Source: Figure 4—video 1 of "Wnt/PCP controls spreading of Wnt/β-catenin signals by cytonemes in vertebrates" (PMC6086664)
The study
The authors use zebrafish embryos, cultured cells and intestinal organoids to ask how the signalling protein Wnt8a is handled by the cells that make it, and what part the receptor tyrosine kinase Ror2 plays.

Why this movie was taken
It goes with the description of cell-surface behaviour in live zebrafish embryos during gastrulation. A small clone of cells expresses Wnt8a-GFP (green, tagged ligand) and, according to the caption, Ror2-mCherry (red, tagged receptor, expected at the cell membrane). Related experiments in the same figure use a membrane mCherry instead, so the exact red construct is slightly uncertain. Cells outside the clone are unlabelled and appear dark. Single panel, both colours merged. Each frame is a Z-projection of a confocal stack; imaging was at 8 hours post fertilisation, one frame every 15 s for 20 min. The printed clock runs from 0:00:00 to 0:20:00. Scale bar 10 µm.

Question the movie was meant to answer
How do the outlines and surfaces of the labelled cells behave over time, and where is the green signal found?

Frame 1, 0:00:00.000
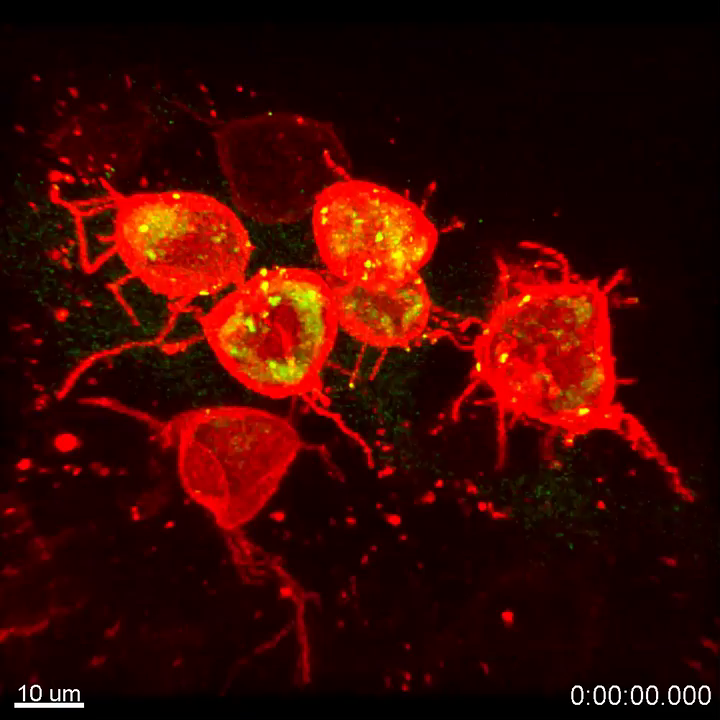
A small clone of gastrula cells is making Wnt8a and reaching into the surrounding tissue with long, thin protrusions. Wnt8a is lipid-modified, so it diffuses poorly in water. After passing through the ER and Golgi to the plasma membrane, it needs help to reach responding cells. In zebrafish, other work shows that signalling filopodia called cytonemes can carry Wnt8a on their tips. Ror2 is a Wnt receptor linked to planar cell polarity signalling and actin control, so the movie can show whether ligand and membrane protrusions behave together in producing cells.

The membrane marker, probably Ror2-mCherry, outlines rounded bodies 15–20 µm across and protrusions, some branched and over 20 µm long, which extend among unlabelled neighbours. Wnt8a-GFP fills the cytoplasm around a ligand-poor centre, probably the nucleus, as expected for cargo in the secretory pathway. It also forms bright puncta at cell edges, and one sits at the tip of a short protrusion below the small central cell. Overlap in a projection does not prove binding to the receptor. The faint specks between cells could be released ligand or background. Expression varies, and two cells carry little ligand. Detached membrane-marked spots may be vesicles, cell fragments or parts of thin processes.

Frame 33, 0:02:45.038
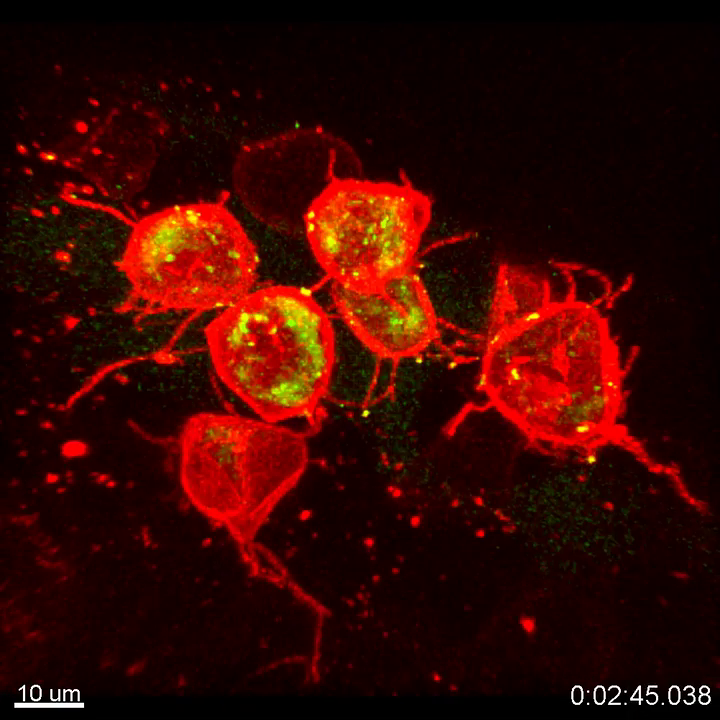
The producing cells are remodelling their protrusions within minutes while a few long ones persist, as expected if actin assembly and disassembly are balanced separately in each process. The central ligand-rich cell loses a process over 10 µm long from its lower side by about 1:15, shortening stepwise as in retraction. Its neighbour's branched, looped processes simplify to one straighter extension. The upper cell lengthens a process toward the large separate cell by about 1:15, with Wnt8a intermittently at its tip.

The upper cell also pushes out a smooth, rounded bulge about 3 µm wide at 2:00, which broadens along the membrane to about 6 µm by 2:30. Its smoothness and quick appearance suggest a bleb, in which pressure lifts membrane off the cortex, so this clone makes both thin processes and blebs.

Wnt8a-GFP stays at the tip of the small cell's lower protrusion throughout, which strengthens the case for stable ligand–membrane association there; a thin strand from the central cell meets this protrusion by about 1:30. More ligand puncta now lie along or near the ends of its processes facing the large cell, but transfer is not visible. Inside the central cell, bright Wnt8a clusters rearrange, probably as trafficking compartments move, while the cytoplasmic pool persists.

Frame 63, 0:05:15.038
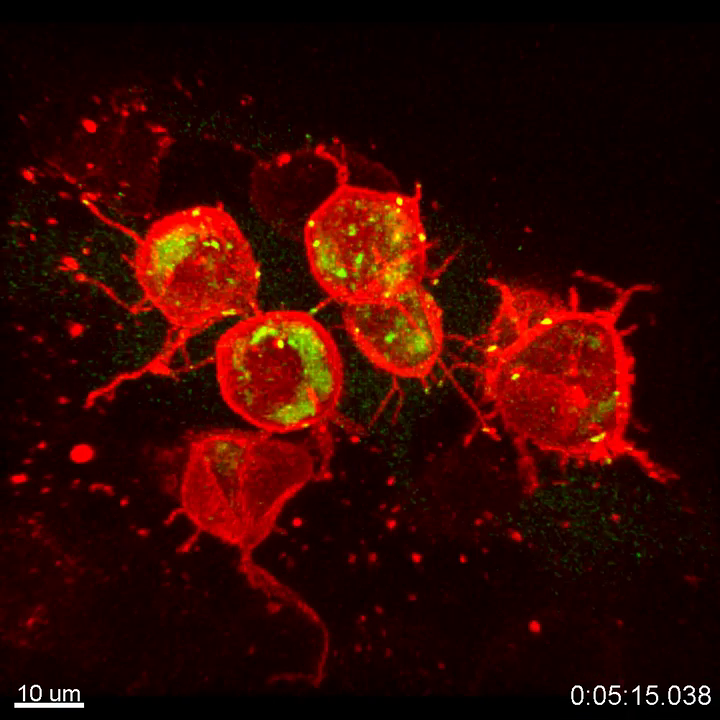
A contact between two producing cells breaks, and Wnt8a appears to leave with it. The punctum below the small cell sits where a strand from the central cell joins the small cell's process until 3:15. At 3:30 the strand lets go and a punctum of similar brightness lies about 2.4 µm nearer the central cell; at 3:45 one lies roughly 4.5 µm nearer still, while the small cell's thin processes remain. The retracting strand may have carried the ligand away, but the frames are too far apart to prove it is one punctum, and no uptake is visible. Elsewhere in zebrafish, Wnt8a puncta are released as a filopodium retracts (PMC3888416).

Another Wnt8a cluster persists on the short bridge between the upper and central cells, shifting slightly along it. From about 3:30 a process spans from the small cell to the large cell, exceeding 10 µm by 4:45, with ligand near its far end, though the large cell could contribute part of it. The upper cell's bulge is gone by about 3:15, so it lasted little more than a minute.

The large cell's outward process roughly halves after 4:15, probably by fast retraction, whereas the lower cell's longest process survives with fewer side loops. The central cell rounds up as its corners disappear, perhaps because fewer attachments pull on its cortex. In the upper cell, Wnt8a becomes more punctate, including at the membrane, consistent with vesicle trafficking or surface clustering.

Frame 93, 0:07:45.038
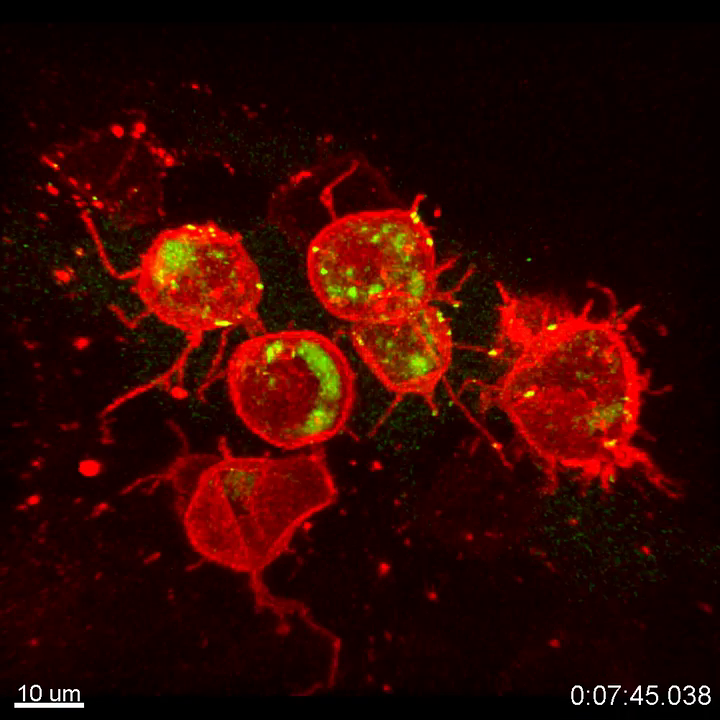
The clone is swapping contacts, and one break leaves Wnt8a between the cells. The bridge between the upper and central cells thins and pulls free of the central cell by about 6:00, leaving a stub on the upper cell. At 6:15 its Wnt8a cluster lies apart from both the stub and the central cell, still carrying membrane marker, and it fades by 6:30 to 6:45. This looks like a pinched-off piece of the bridge with ligand on it, though a connection too thin to see is possible; where it goes next is hidden. By contrast, the small cell's long process toward the large cell survives and lengthens to about 16 µm. Its Wnt8a now sits slightly behind the tip, as if the membrane grew past the cluster, and the tip passes beside the large cell rather than clearly ending on it.

The left cell's looped network opens into separate processes, while the lower cell grows new branches from its upper flank after about 6:30, probably through local actin assembly.

In the rounded central cell, intracellular Wnt8a gathers into a crescent beside a clearer ligand-poor centre, probably because secretory compartments shift around an off-centre nucleus. Rounding before division is possible, but no division is visible.

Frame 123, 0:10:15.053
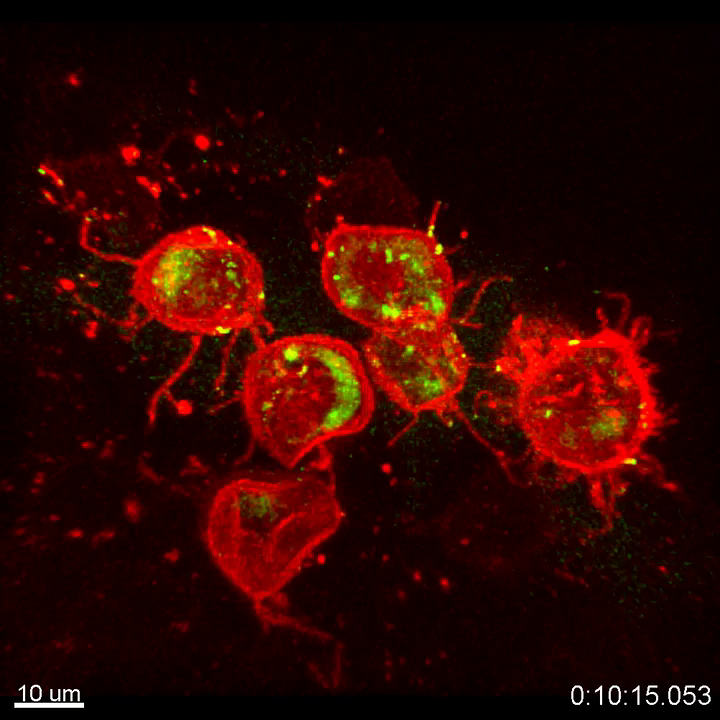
The central cell leaves its rounded state and becomes angular again, which weakens the suggestion that it was preparing to divide. Its lower flank flattens and turns concave from about 9:00, and the corner beside it is drawn into a point by 9:45. Meanwhile the lower cell separates from it, and a membrane strand between them lengthens. This strand joins the concave flank, not the point, so pull from it does not readily explain the point; local actomyosin activity or internal pressure could. A second thin strand runs down beside the point by about 9:45.

The large cell changes from polygonal to round from about 8:15 and carries many short spikes, while a thin process from the small cell still reaches it with a Wnt8a punctum at the contact.

Elsewhere, cells are remodelling individual processes independently. The upper cell's hooked process collapses by about 9:15 and is a stub by 10:15. On its outer flank another process holds bright Wnt8a puncta at its base, which come to lie partly on its lower shaft, and a smaller punctum at its tip, so one process can bear ligand at both ends. The lower cell's recent flank branches also disappear.

The central cell's Wnt8a crescent persists despite the shape change, while the irregular clusters nearby condense into a rounder spot by 9:00, perhaps by fusion or clustering of trafficking compartments.

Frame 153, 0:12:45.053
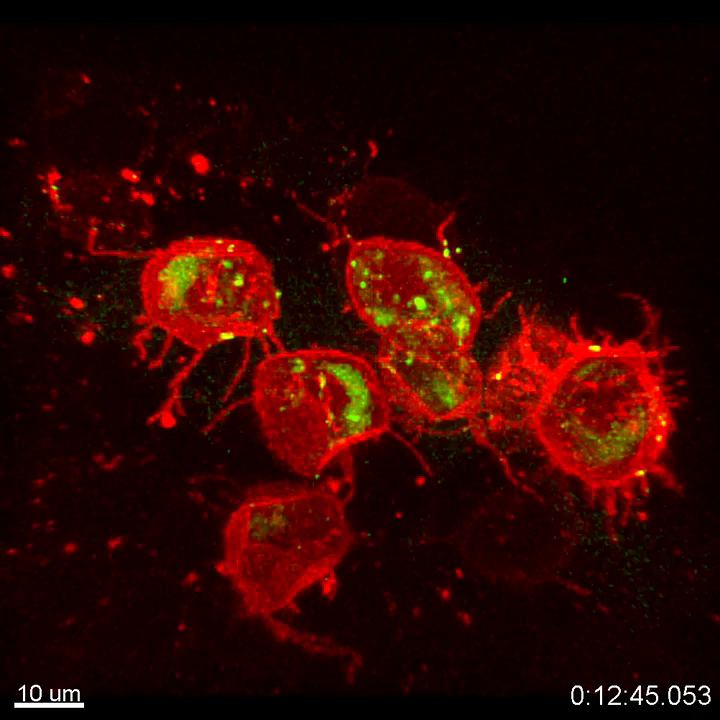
The central cell pushes its pointed lower end out into a broad, blunt lobe, which is already rounding by about 11:15. Internal pressure against a locally weakened cortex, as in blebs of other zebrafish gastrula cells (PMC2994655), could explain the lobe; without an actin marker, protrusive actin remains possible. The lobe stays ligand-poor while the Wnt8a crescent holds its place, so bulk secretory cargo has not followed the membrane. The rounder Wnt8a spot breaks up by about 12:15, leaving smaller puncta, some lined up beside the lobe. That condensation was therefore reversible.

By 12:45 this cell also has a process about 9 µm long at its lower corner, with no obvious ligand at its tip. On the upper cell's flank process, Wnt8a clusters stay at the base while the small tip punctum flickers and is lost by about 12:45, although the process remains. Ligand at a tip is thus not needed for the process to last a few frames longer.

In the large cell, a compact Wnt8a patch spreads into an arc, probably as secretory compartments redistribute. On the side facing the small cell, its irregular membrane fringe rounds into a dome by about 12:15, roughly 9 by 10 µm by 12:45 and crossed by membrane strands, so a broad protrusion is forming there too.

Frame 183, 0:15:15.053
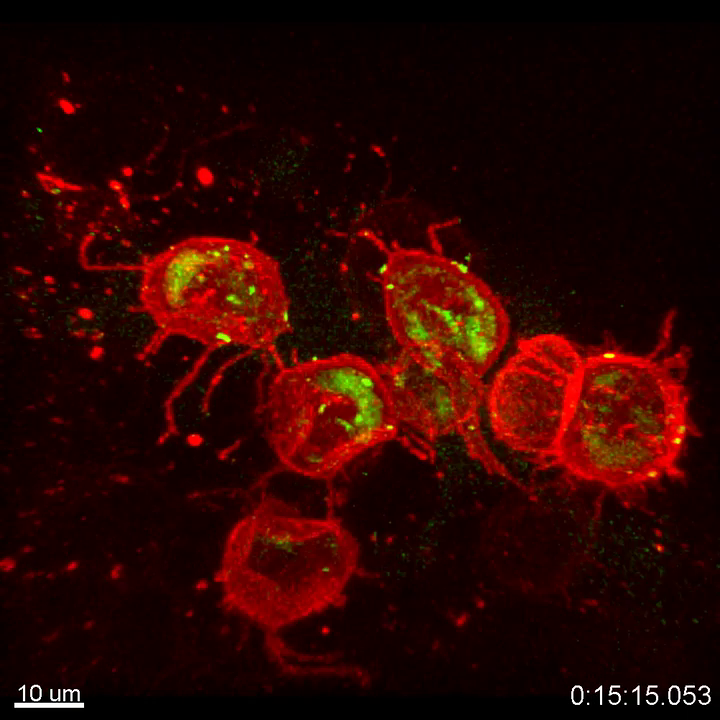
The large cell blebs on the side facing the small cell, over the dome already there. A small, smooth swelling absent at 13:15 is about 6 µm wide at 13:30 and 8 µm at 13:45; at 14:00 the neighbouring dome, until then crossed by strands, becomes smooth too. The two grow and join into a domed lobe roughly 11 by 17 µm, with fine membrane strands across its upper part by 15:15. Such sudden, smooth growth suggests pressure driving membrane past a weakened cortex. The bright ridge at its base could be old cortex and folded membrane left behind, although an overlapping neighbour is possible. The cell's short spikes become sparser, perhaps supplying membrane to the lobe. Wnt8a stays in the cell body, as it did when the central cell formed its lobe; that cell now rounds again.

In the upper cell, round Wnt8a spots give way to elongated clusters, probably through compartment rearrangement. Its Wnt8a patch now sits on the membrane beside the flank process rather than at its base, so the two can move independently. The process still shows a faint tip punctum at times.

The old strand between the lower and central cells is lost by about 13:45. The lower cell then raises two new processes from its upper edge by 14:15, and both reach the central cell by 14:45, so the contact is rebuilt, probably from the lower cell's side.

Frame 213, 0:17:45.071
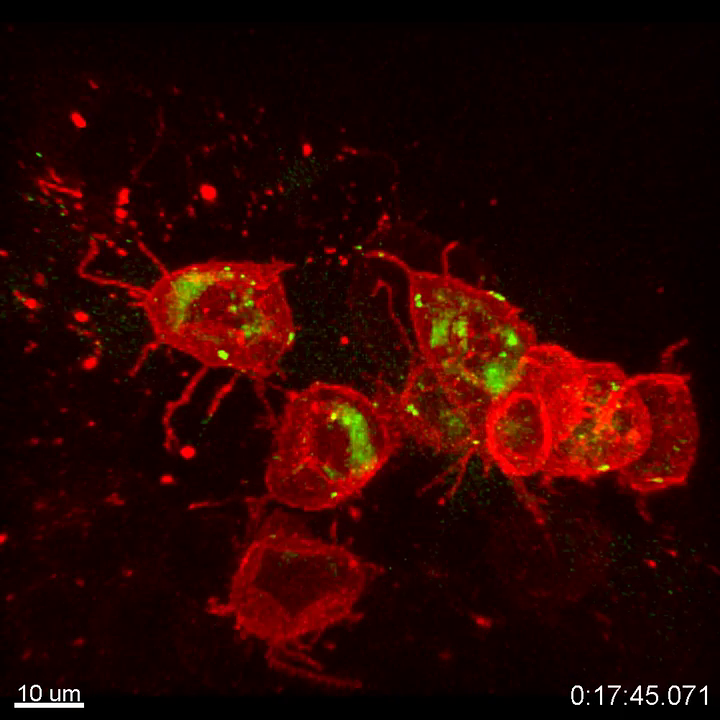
The large cell draws its contents toward the lobe it made earlier, but most of its Wnt8a does not enter it. From 15:30 to 16:30 the ligand-containing interior shifts about 2 µm toward the small cell and becomes more compact, while the outer edge stays roughly in place and leaves a ligand-poor compartment behind. The front of this interior stops short of the ridge at the lobe's base. At 16:15 a smooth membrane bulge without obvious ligand crosses that ridge, so contraction at the rear may be pushing fluid and membrane forward ahead of the organelles. At 16:45 a second, smaller lobe, about 9 by 12 µm, stands out at the front; the leading edge steps forward by about 2 µm within 15 s, suggesting repeated blebbing, although it largely occupies the first lobe's place. Faint Wnt8a within its outline from about 17:00 could be entering cargo or overlapping structures. Opposed lobes can accompany division, but no separation is visible.

As this cell closes the gap with the upper cell, Wnt8a in the upper cell concentrates at the end nearest the contact, through polarised trafficking or simply compartment displacement. The upper cell also extends a hooked process about 10 µm long; on another process, small Wnt8a puncta lie at or just behind the tip from about 16:15. Tip loading therefore still occurs, though delivery remains unseen.

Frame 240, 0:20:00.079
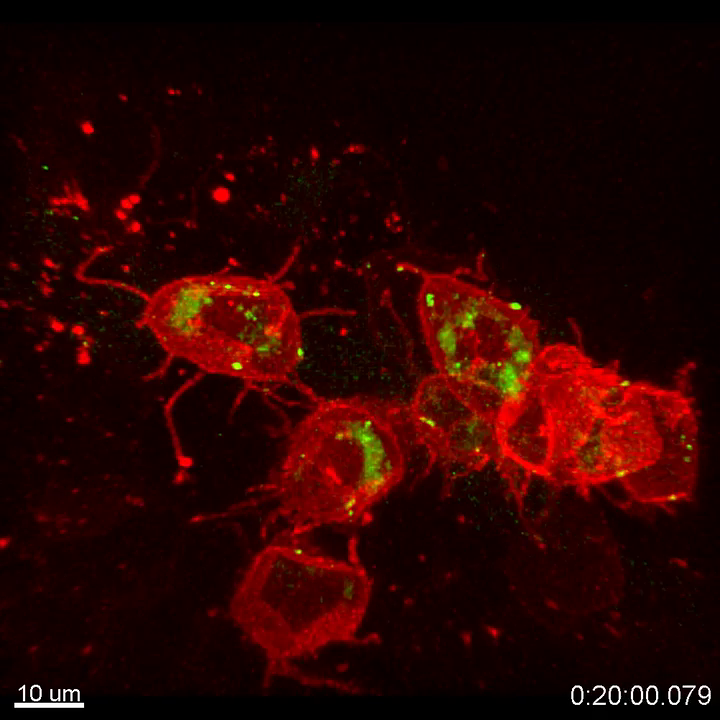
The producing cells are now making brief contacts through their protrusions. After 18:00 the left cell sends a new process from the flank facing the upper cell; it is about 13 µm long by 18:45 and appears to meet the upper cell's hooked process. The two form one continuous line until about 19:15, so the contact lasts at least 30 s; they are apart by 19:30, and by 20:00 the left cell's process has shortened to about 8 µm. An overlap in projection is still possible. Wnt8a stays at its base, with no visible transfer. The upper cell's other process, by contrast, carries Wnt8a at its end to the last frame. The left cell's long lower process comes to end on a membrane-marked spot by about 18:30, perhaps a captured vesicle or its own swollen tip.

The central cell's smooth lower lobe turns angular and then ragged, fringed with thin processes. Its membrane is probably retracting from attachment points, or recovering an actin cortex after blebbing. The Wnt8a crescent barely changes.

The large cell's second lobe broadens into a wedge without advancing further, and the swelling on its upper side, already present at 17:45, only becomes more sharply domed by 19:15. The large cell's front is thus mostly being reshaped rather than extended by clear new blebs. No division occurs by the end.

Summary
Cells making the lipid-modified signal Wnt8a hold most of it in internal, probably secretory, compartments, with smaller clusters at the plasma membrane and on thin protrusions. Elsewhere in zebrafish, such protrusions (cytonemes) carry Wnt8a to responding cells. Here, the clone rebuilt them within minutes. The central cell lost a long process by 1:15, while the small cell's process toward the large cell was present by 3:30 and reached about 16 µm by 7:45. Some ligand sites were temporary and ended as contacts broke: a tip punctum below the small cell left it at 3:30, apparently toward the central cell, and the bridge between the upper and central cells came apart around 6:00, leaving its cluster briefly between them.

Whole cell surfaces also deformed. The upper cell made a short-lived bulge from 2:00 to about 3:00, and the central cell pushed out a ligand-poor lobe around 11:00. The large cell rounded up after 8:15, formed a dome by 12:15, and smooth lobes from 13:30 and at 16:45, probably by blebbing. Brief contacts continued to the end, without proven ligand uptake or any division.

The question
The movie answers this partly. It clearly shows that labelled cells continually extend, retract and reconnect thin processes, while some also form broad lobes (0:00, 5:15, 10:15 and 15:15). Wnt8a-GFP lies mainly inside producing cells, with puncta on their edges and some at protrusion tips (0:00, 8:30, 17:15) or on shafts and bridges (5:15); many processes carry none visibly. The movie does not show whether ligand reaches unlabelled neighbours, and the two clusters that came loose (3:30, 6:15) cannot be followed into a cell. Projection overlap does not establish Ror2 binding, the red construct is uncertain, and without a control clone Ror2's role cannot be judged.

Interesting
1. Two Wnt8a clusters left their sites just as producing cells lost contact (3:15–3:45 and 6:00–6:30), the second carrying membrane marker. Breaking a bridge may release ligand on a piece of membrane; Wnt8a puncta are known to be released as filopodia retract (PMC3888416). I am confident of the timing, less so of the clusters' identity between frames. Faster imaging in 3D, with a second membrane label in neighbours, would test it.

2. A bright Wnt8a punctum sits on the left cell's lower edge from start to end, never moving more than about 1.3 µm between frames, whereas some tip clusters were lost. It could be a stable store near protrusion bases. Confidence that it is one structure is fairly good; photoconverting it, with surface-only labelling, would show whether it persists or feeds protrusions.

3. The lower cell bears a process over 20 µm long during the first half of the movie despite little Wnt8a and a weaker membrane signal. Long protrusions may not need high ligand levels. The observation is firm, but the inference is weak from one cell. Measuring protrusions across clones with separately varied Wnt8a and Ror2 doses would test it.

